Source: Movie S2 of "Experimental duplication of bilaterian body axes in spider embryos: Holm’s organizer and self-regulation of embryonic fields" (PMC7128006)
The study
The authors revisit Åke Holm's 1952 spider embryo manipulations, using transplantation and laser ablation in living embryos to ask how body axes are set up.

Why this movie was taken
It compares a normal embryo (left, "Normal") with one given an extra cumulus (right, "Cumulus grafted") in the jumping spider Hasarius adansoni. The cumulus (cm) is a small, whitish, dense cell mass in the early embryo. One from a sibling donor (graft) was placed opposite the host's own (intact), with respect to the embryonic polar region. The live time-lapse has no stated fluorescent marker; the clock reads days:hours:minutes, and on the right starts after transplantation. The two embryos do not look equally old at zero. The grafted embryo was fixed within 5 min of its last live image and stained for DNA (blue), then shown from several angles; the left panel is black in the last frame. Labels: ex, extraembryonic region; Ch, chelicera; Pp, pedipalp; L1-L4, walking legs. Scale bars 50 µm.

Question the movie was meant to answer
Does a grafted cumulus change how the host embryo develops compared with a normal embryo, and if so, how and where?

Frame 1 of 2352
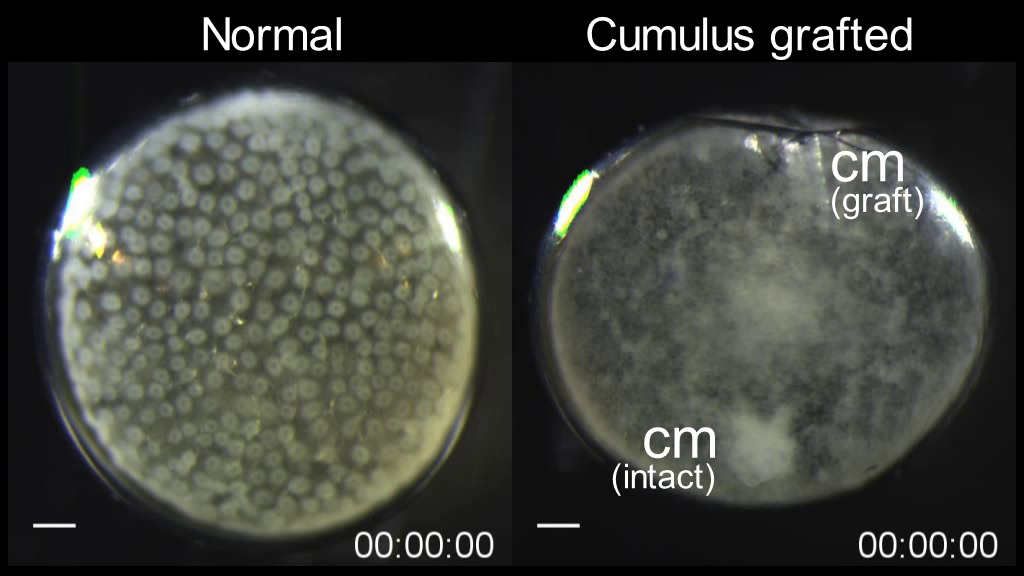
A spider embryo begins as a thin layer of cells around a large yolk mass, and part of that layer condenses into the embryo proper. The cumulus is a compact cell group that normally travels from the embryonic polar region to one side. In the house spider *Parasteatoda*, cumulus cells express the BMP ligand Dpp and activate BMP signalling in the overlying epithelium. That side becomes dorsal, where the germ disc opens into extraembryonic tissue, while the opposite side, with less BMP signalling, becomes ventral. The graft asks whether a second cumulus, placed opposite the first, can impose a second dorsal side on tissue that would otherwise be ventral.

The normal embryo is still at an early blastoderm stage: its whitish cells, or nuclei with their surrounding cytoplasm, are spaced fairly evenly over darker yolk, with no cumulus or obvious axis in view. The grafted host is older. Its cells are small and crowded, a diffuse pale area lies near the centre, probably the embryonic polar region, and its own cumulus already forms a dense white patch well to one side. The donor cumulus lies at the opposite edge, where the puckered surface probably marks the operation site. No response to it can be judged yet.

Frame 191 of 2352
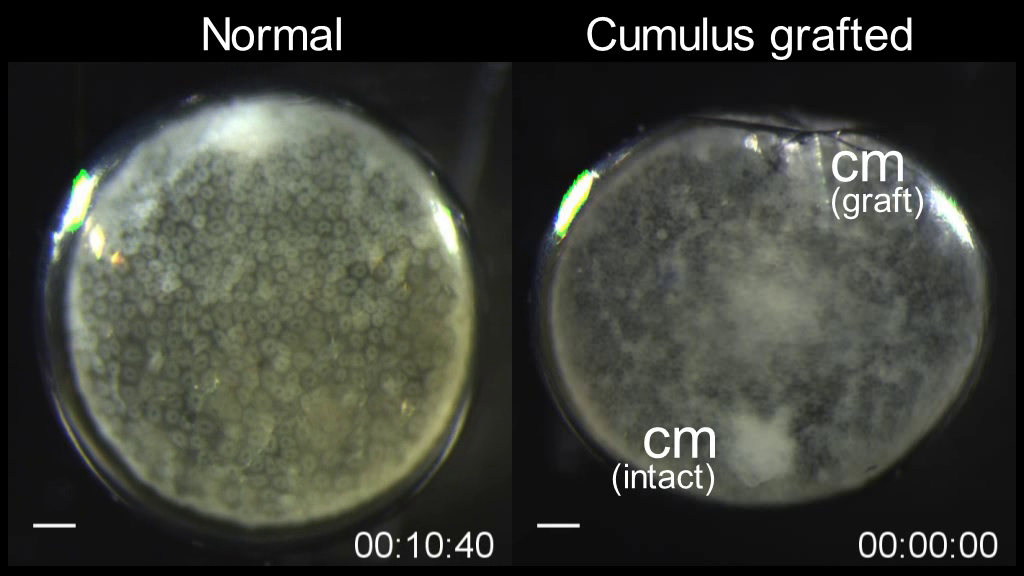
The normal embryo is building up its blastoderm and gaining its first clear asymmetry. Over 10 h 40 min its cells become smaller, more numerous and more tightly packed, closing most of the gaps over the yolk. Continued division probably explains much of this, though cells may also be moving together, since single divisions cannot be followed here.

At one edge of the visible surface, a faint pale area at about 3.5 h becomes a distinct white patch by about 5 h, then brightens and widens. Cells piling up there would hide the dark yolk, so this is probably the primary thickening at the embryonic polar region, where in other spiders cells move inward and the cumulus originates. It could include early cumulus cells, but no separate cumulus has migrated away. Late on, a pale sheet also spreads along the neighbouring margin, suggesting that cells are gathering toward that side.

The grafted host is held at time zero, so it says nothing yet about the graft.

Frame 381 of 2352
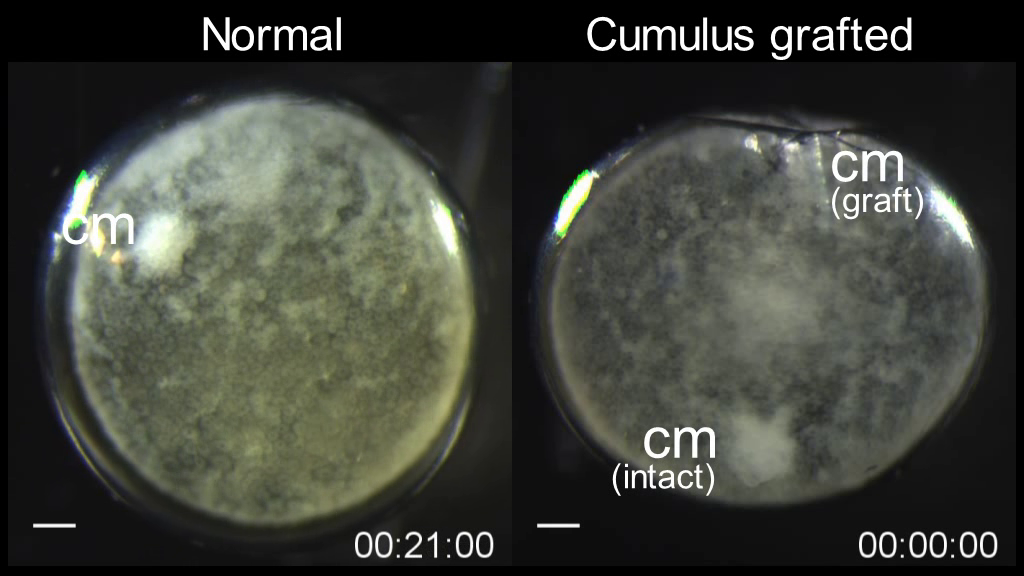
The normal embryo is breaking its radial symmetry: its cumulus separates from the primary thickening and moves to one side as a compact group. Until about 14 h the thickening only grows and brightens, probably as more cells move inward. By 15 h 40 min a dense mass sits on its flank, and by 17 h 30 min this is a rounded cluster, with a broader, fainter patch left at the polar region. The cluster travels roughly 100 µm by 19 h 20 min, then slows sharply, and its outline loosens slightly by 21 h.

In *Parasteatoda*, cumulus cells migrate beneath the epithelium and depend on Hedgehog signalling. Similar movement here would put a signalling source under the future dorsal side, though no BMP response is visible.

Surface cells become finer and harder to resolve, while pale clumps appear between them, perhaps internalised cells. The arrangement now resembles the host at time zero, supporting its pale centre as the polar region. The host is still held there.

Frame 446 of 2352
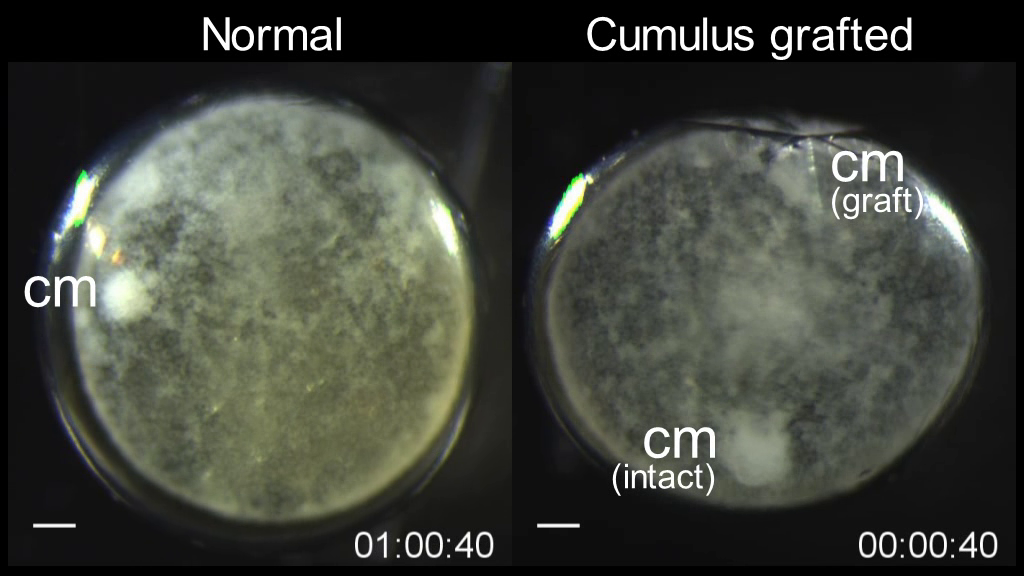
The normal embryo's cumulus resumes travel away from the embryonic polar region, so the slowing noted earlier was a pause rather than arrival. It covers roughly 75 µm at a fairly steady pace until about 24 h, then barely advances over the last 40 min, though it is nearing the curved edge, where movement looks foreshortened. Its loose outline becomes rounder and tighter, which suggests that its cells stay cohesive and move as one group.

Behind it, from about 22 h 50 min, a darker area opens and widens as yolk shows between sparser pale cells. Internal cells may have dispersed, or the surface cells may be thinning, perhaps as an early step toward extraembryonic fate. The primary thickening fades, while pale tissue gathers at its flanks, consistent with its cells spreading outward.

The grafted host has now run for 40 min. Its own cumulus looks slightly smoother but stays in place, and a pale mass shows beneath the operation site, probably the graft. No host response is visible.

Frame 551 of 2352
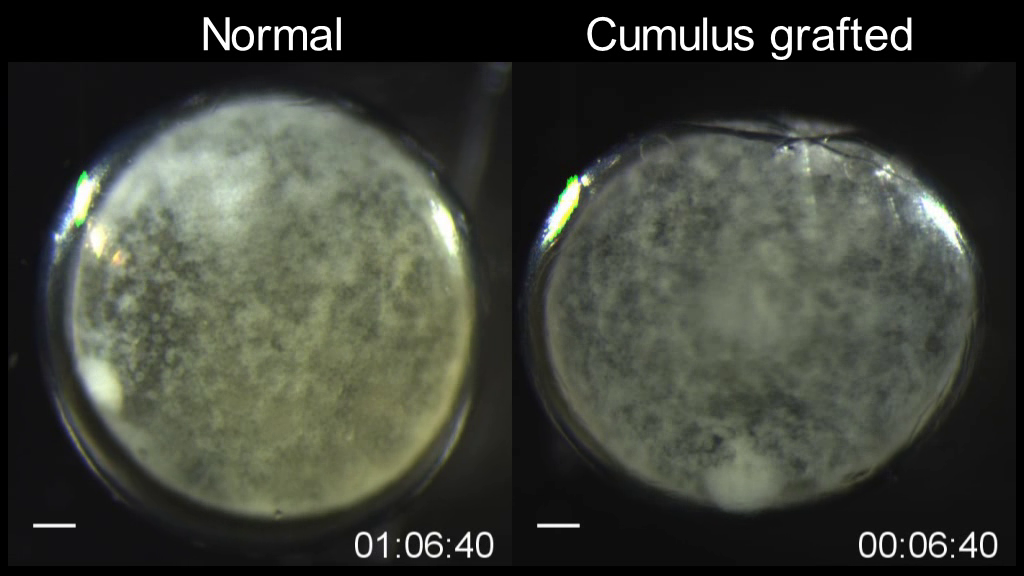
The normal embryo's cumulus keeps moving away from the polar region, covering a further 110 µm or so in 6 h at a fairly steady pace and reaching the visible edge as one compact group. The slowing near 24 h was therefore another pause.

The dark zone behind it lengthens along its path, and separate round cells now stand out over exposed yolk. This supports surface thinning on the future dorsal side, probably an early step toward extraembryonic fate. BMP signalling from the cumulus could drive it, but cells moving away beneath the surface would also expose yolk. Beside this zone, the fading polar tissue brightens again from about 28 h 40 min into a broad pale patch, suggesting that cells are gathering or thickening there.

The host's own cumulus also moves outward, by roughly 35 µm, and yolk darkens behind it, so normal patterning continues after surgery. The graft behaves similarly: its compact pale mass moves outward by at least 25 µm, away from the polar region, and by about 6 h it is flattening along the wounded rim. Donor cumulus cells may therefore still migrate in their new site, although settling into the wound would look the same. No matching clear zone has opened behind it.

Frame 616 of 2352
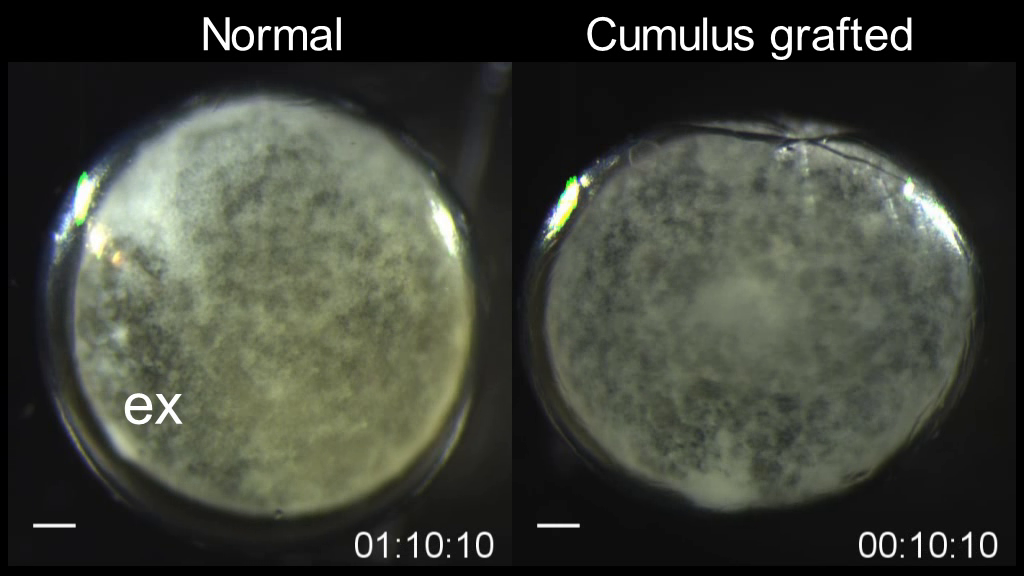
The normal embryo is setting off its future dorsal side as extraembryonic tissue, now labelled ex. Its cumulus narrows against the edge and is out of view by 34 h 10 min, probably carried round the curve by its migration, although dispersal there would look the same. Sparse cells over exposed yolk persist after it passes, so the change it leaves behind is lasting. Beside this zone, the broad pale polar patch shifts toward the extraembryonic side and gains a sharper edge. Its cells may be moving as a sheet, but a small turn of the whole embryo could contribute.

The host is repeating this on its own cumulus side. The thinned area behind the cumulus widens, with separate cells showing against yolk, while the cumulus loses its round outline and spreads along the margin, through dispersal, foreshortening or both. The polar patch becomes more distinct. Yolk is mottled near the graft too, but no more clearly than elsewhere, so a second extraembryonic region cannot yet be claimed.

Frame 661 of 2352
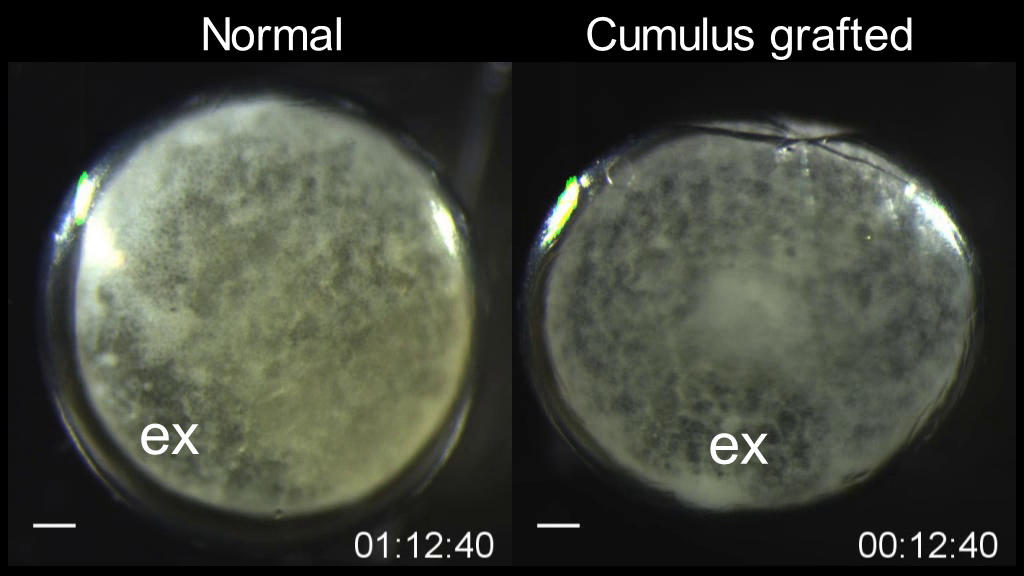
The normal embryo is turning as a whole, carrying a sharper boundary between embryonic and extraembryonic tissue with it. The pale polar tissue moves roughly 50 µm toward the extraembryonic side over 2.5 h, narrowing from a broad patch into a band and leaving finely speckled, closely packed cells behind it. The sparse, yolk-exposing zone recedes ahead of it. Surface detail over most of the visible hemisphere turns together by about 15°, which is enough to explain the shift, so it is weak evidence for embryonic cells advancing over extraembryonic ones. The narrowing and sharper edge are less easily explained by turning and may reflect cells gathering along the boundary.

In the host, the area behind its own cumulus has become recognisably extraembryonic (ex): separate cells form a loose mesh over dark yolk, and only a faint pale remnant of the cumulus remains at the margin. The host has therefore made its expected dorsal side. Its polar patch broadens slightly and stays in place. Dark gaps sharpen across much of the surface, including near the graft, but without a distinct clear zone there, so a second dorsal response is still not evident.

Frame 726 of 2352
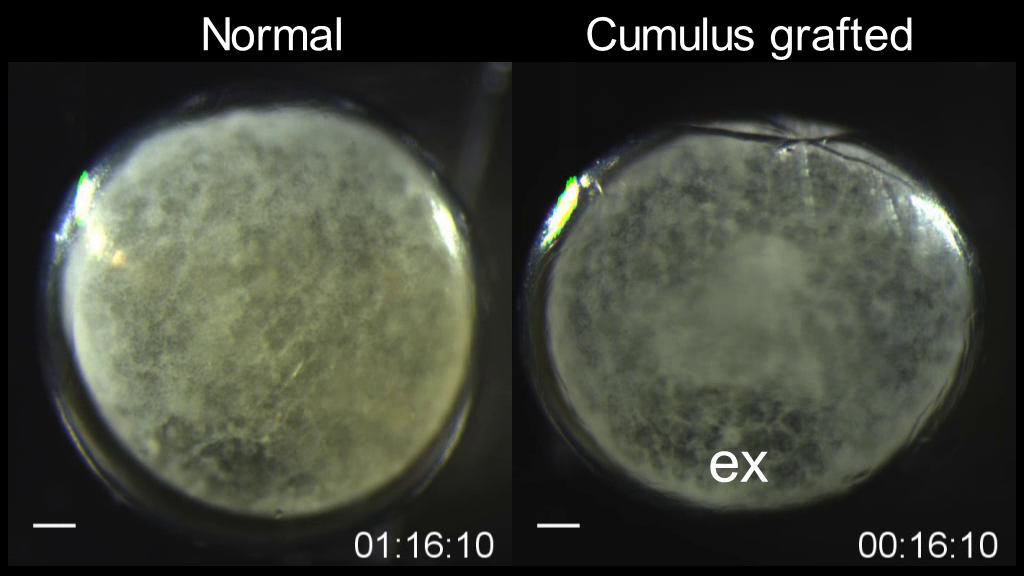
The normal embryo keeps turning as one body, and faster: over 3.5 h the visible surface rotates by about 35° around the viewing direction. The pale polar band and the sparse, yolk-exposing zone are carried around the margin together, along with separate cells within that zone. The zone's retreat from view is therefore mainly a change of viewpoint, not embryonic tissue overgrowing extraembryonic tissue. The egg coverings and their wrinkles stay put, so the embryo, or at least its whole cell layer, is sliding inside them. The pale band does change in its own right, fading into a more even, finely textured sheet.

The host changes more in shape. Its polar patch, still compact until about 14 h, spreads toward the extraembryonic side over the next 2 h and becomes a broad field roughly 200 µm wide, ending abruptly at the loose cell mesh. Cells are probably spreading outward or gathering beneath the epithelium there. A brighter lobe also reaches toward the graft, so growth is not confined to the host's own dorsal side. That could be an early graft effect, but no clear second extraembryonic zone has opened.

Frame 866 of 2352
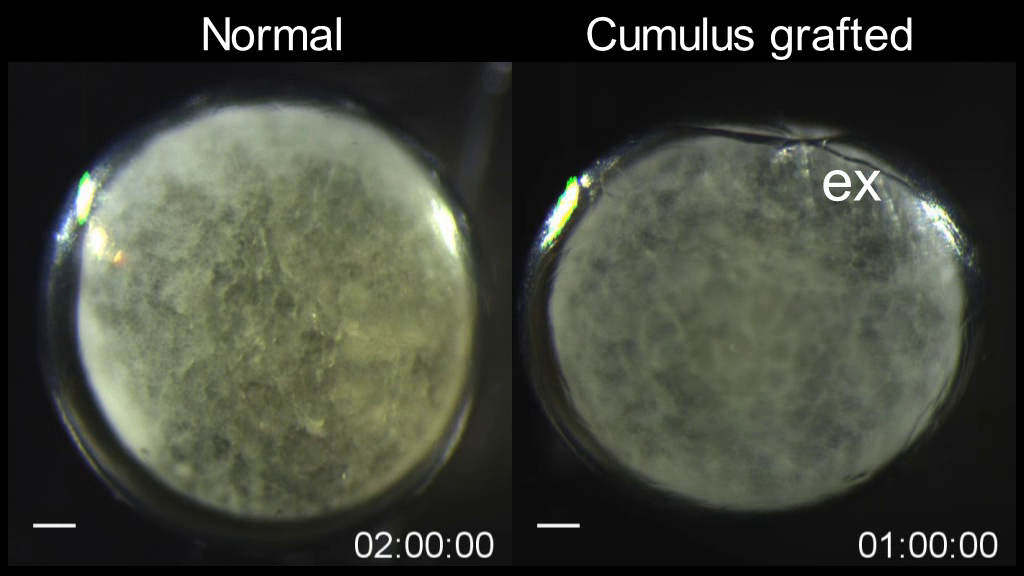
The grafted host now opens a second extraembryonic region beside the donor cumulus, labelled ex from about 19 h. Yolk shows there as separate dark gaps that enlarge by 24 h, the first clear sign of a graft response. Signals from the graft, probably BMP, may have turned would-be ventral tissue dorsal: in a tarantula, cumulus grafts raise BMP-pathway activity around themselves within 15-20 h (PMC7128004). Wound-related thinning could contribute. Meanwhile the host's whole visible surface moves away from the graft and toward its own dorsal side, about 120 µm at the centre between 16 and 24 h. This carries the polar field off centre as its edges blur, takes the host's own loose mesh almost out of view by about 21 h, and brings the graft side round into view. The apparent loss of the first extraembryonic region is thus not regression.

The normal embryo is turning too, by roughly 20-30°, which brings its loose mesh over yolk across the centre, mostly after 20 h on the host's clock. Dense pale tissue sharpens along the margins, probably the forming germ band.

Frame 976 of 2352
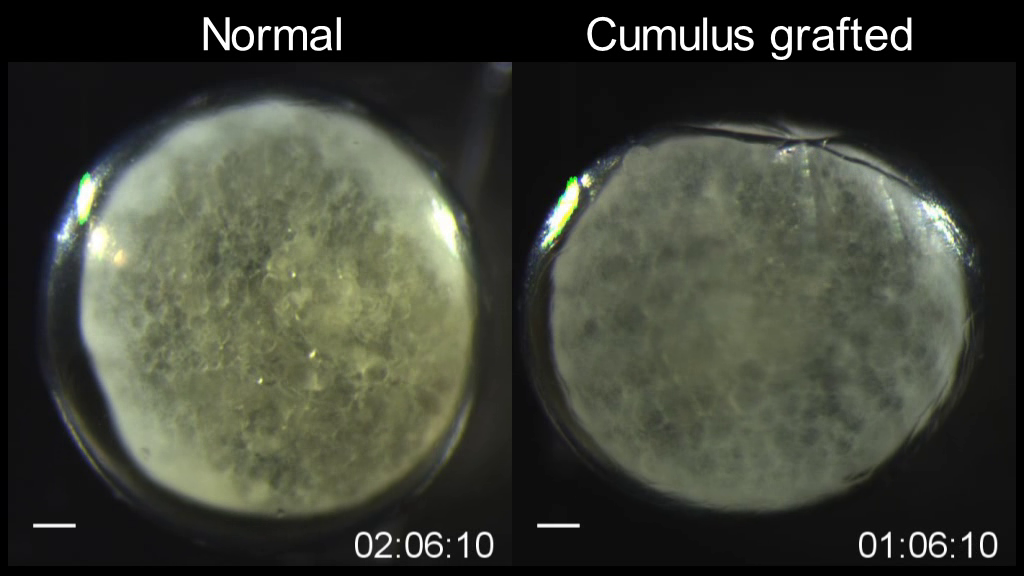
The normal embryo's extraembryonic territory thins further as its embryonic cells gather into a thicker germ band, seen partly edge-on. Over about 6 h, the speckled tissue between them clears, leaving rounded yolk bodies in a cell mesh right up to a dense pale rim. The embryo turns by about a further 25°, but turning alone would not clear the mesh or thicken the rim. The change fits cells moving toward the band, though flattening of extraembryonic cells would also expose yolk. A shallow indentation and faint cross-banding appear along the rim, possibly early segmentation, but too indistinct to count as segments.

The grafted host's surface keeps moving away from the wound, by roughly another 60 µm. Tissue of the earlier polar field has now been carried into the half nearest the host's own dorsal side, so the blurred pale centre is no longer that field: other tissue has moved through it, and the glow may partly come from yolk deep below. Yolk gaps are less concentrated near the donor cumulus, and by about 29 h they also dot the flank farther from the wound, while those beside the graft become finer and less stark. Drift of thinned tissue explains some of this, and thinning may also be spreading. No germ band or second axis is recognisable yet.

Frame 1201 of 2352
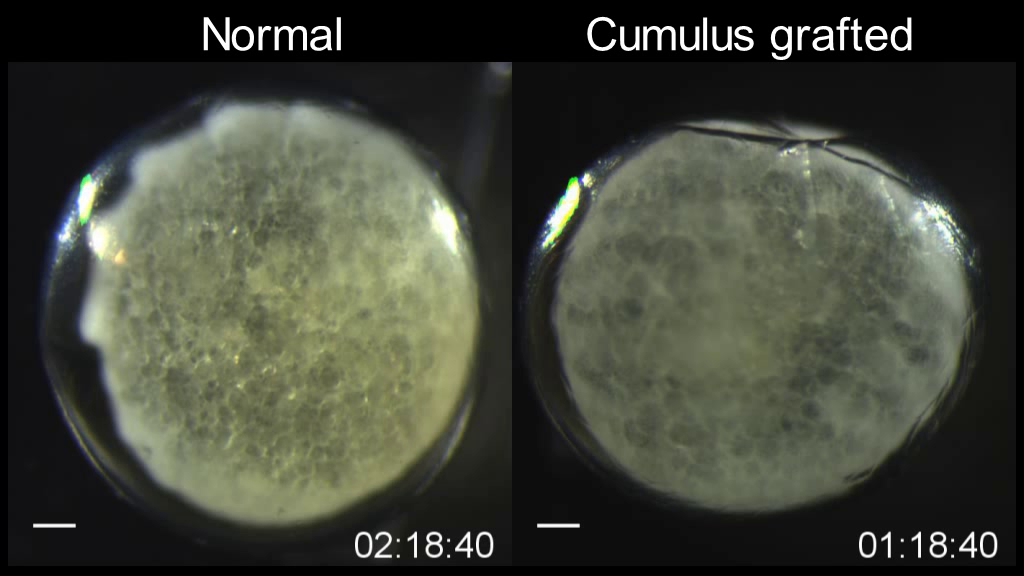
The normal embryo's germ band is now taking on relief, as its smooth rim becomes a series of lobes. A dip in the rim appears by about 60 h and deepens, and a bulge stands out on the neighbouring margin by about 64 h. By 66 h 40 min there are several rounded projections separated by notches. These are probably segments or early limb buds seen edge-on, which strengthens the earlier hint of segmentation, though none can be named yet. Between the rims, the extraembryonic mesh still covers the yolk and its cells keep rearranging, but the territory itself changes little.

The grafted host shows no such outgrowth. Its surface goes on moving away from the wound, by about 40 µm in 12 h, more slowly than before. A pale central area remains with yolk gaps on both flanks, and from about 40 h broad pale patches also form on the flank toward the graft side, so embryonic tissue is condensing on both sides of the new extraembryonic area. On the opposite flank, gaps enlarge from about 36 h and become separated by faint pale bands. Cells may be gathering into segmental stripes there, but the bands are too irregular to distinguish this from a coarse extraembryonic mesh. A second axis remains unproven.

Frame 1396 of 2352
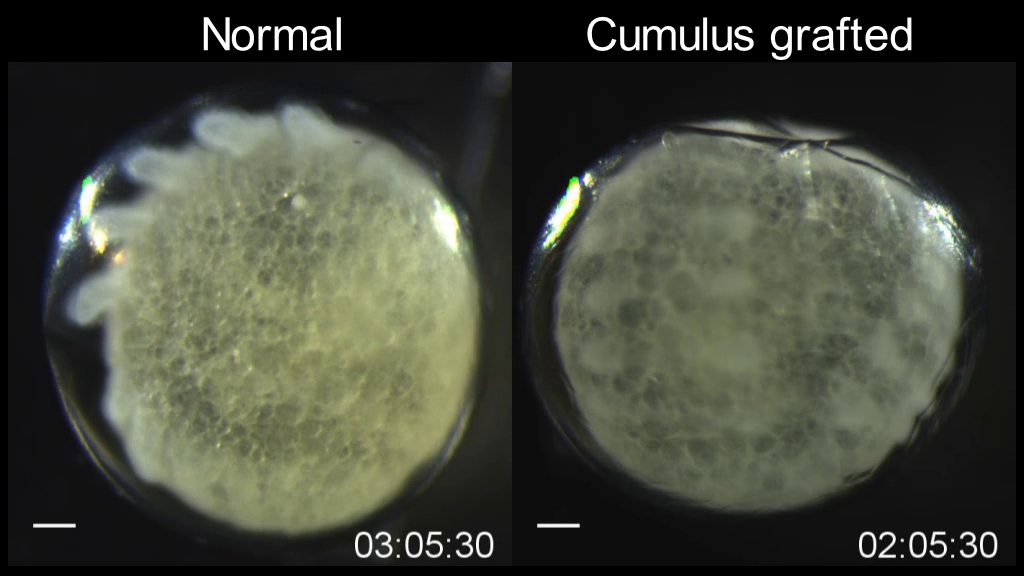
The normal embryo's germ band is now growing its limbs, which confirms that the lobes seen earlier were limb buds. The labels assign them in order from pedipalp (Pp) to L1-L4, with the chelicera (Ch) beyond the pedipalp. Over 11 h the leg buds lengthen from low bumps into finger-like projections, L4 reaching roughly 50 µm, probably through cell division and rearrangement along each limb. Smaller bulges behind L4 suggest that opisthosomal segments are also gaining relief. In the extraembryonic mesh, a faint ring at 72 h becomes a compact pale body by about 74 h and persists; it may be a cell cluster, but its identity is unclear.

In the grafted host, the blurred centre resolves into a row of pale blocks separated by narrow darker gaps, most clearly after 50 h. These are probably segments or limb buds seen face-on, so segmented tissue seems to lie between two yolk-exposing flanks, with ex labelled again on the graft side. Beyond that flank, the margin loses its smooth outline from about 46 h and becomes a series of low lobes, probably the host's first limb buds in profile. Segmented tissue on both sides of the new ex strengthens the case for a second dorsal region, but neither blocks nor lobes can be named.

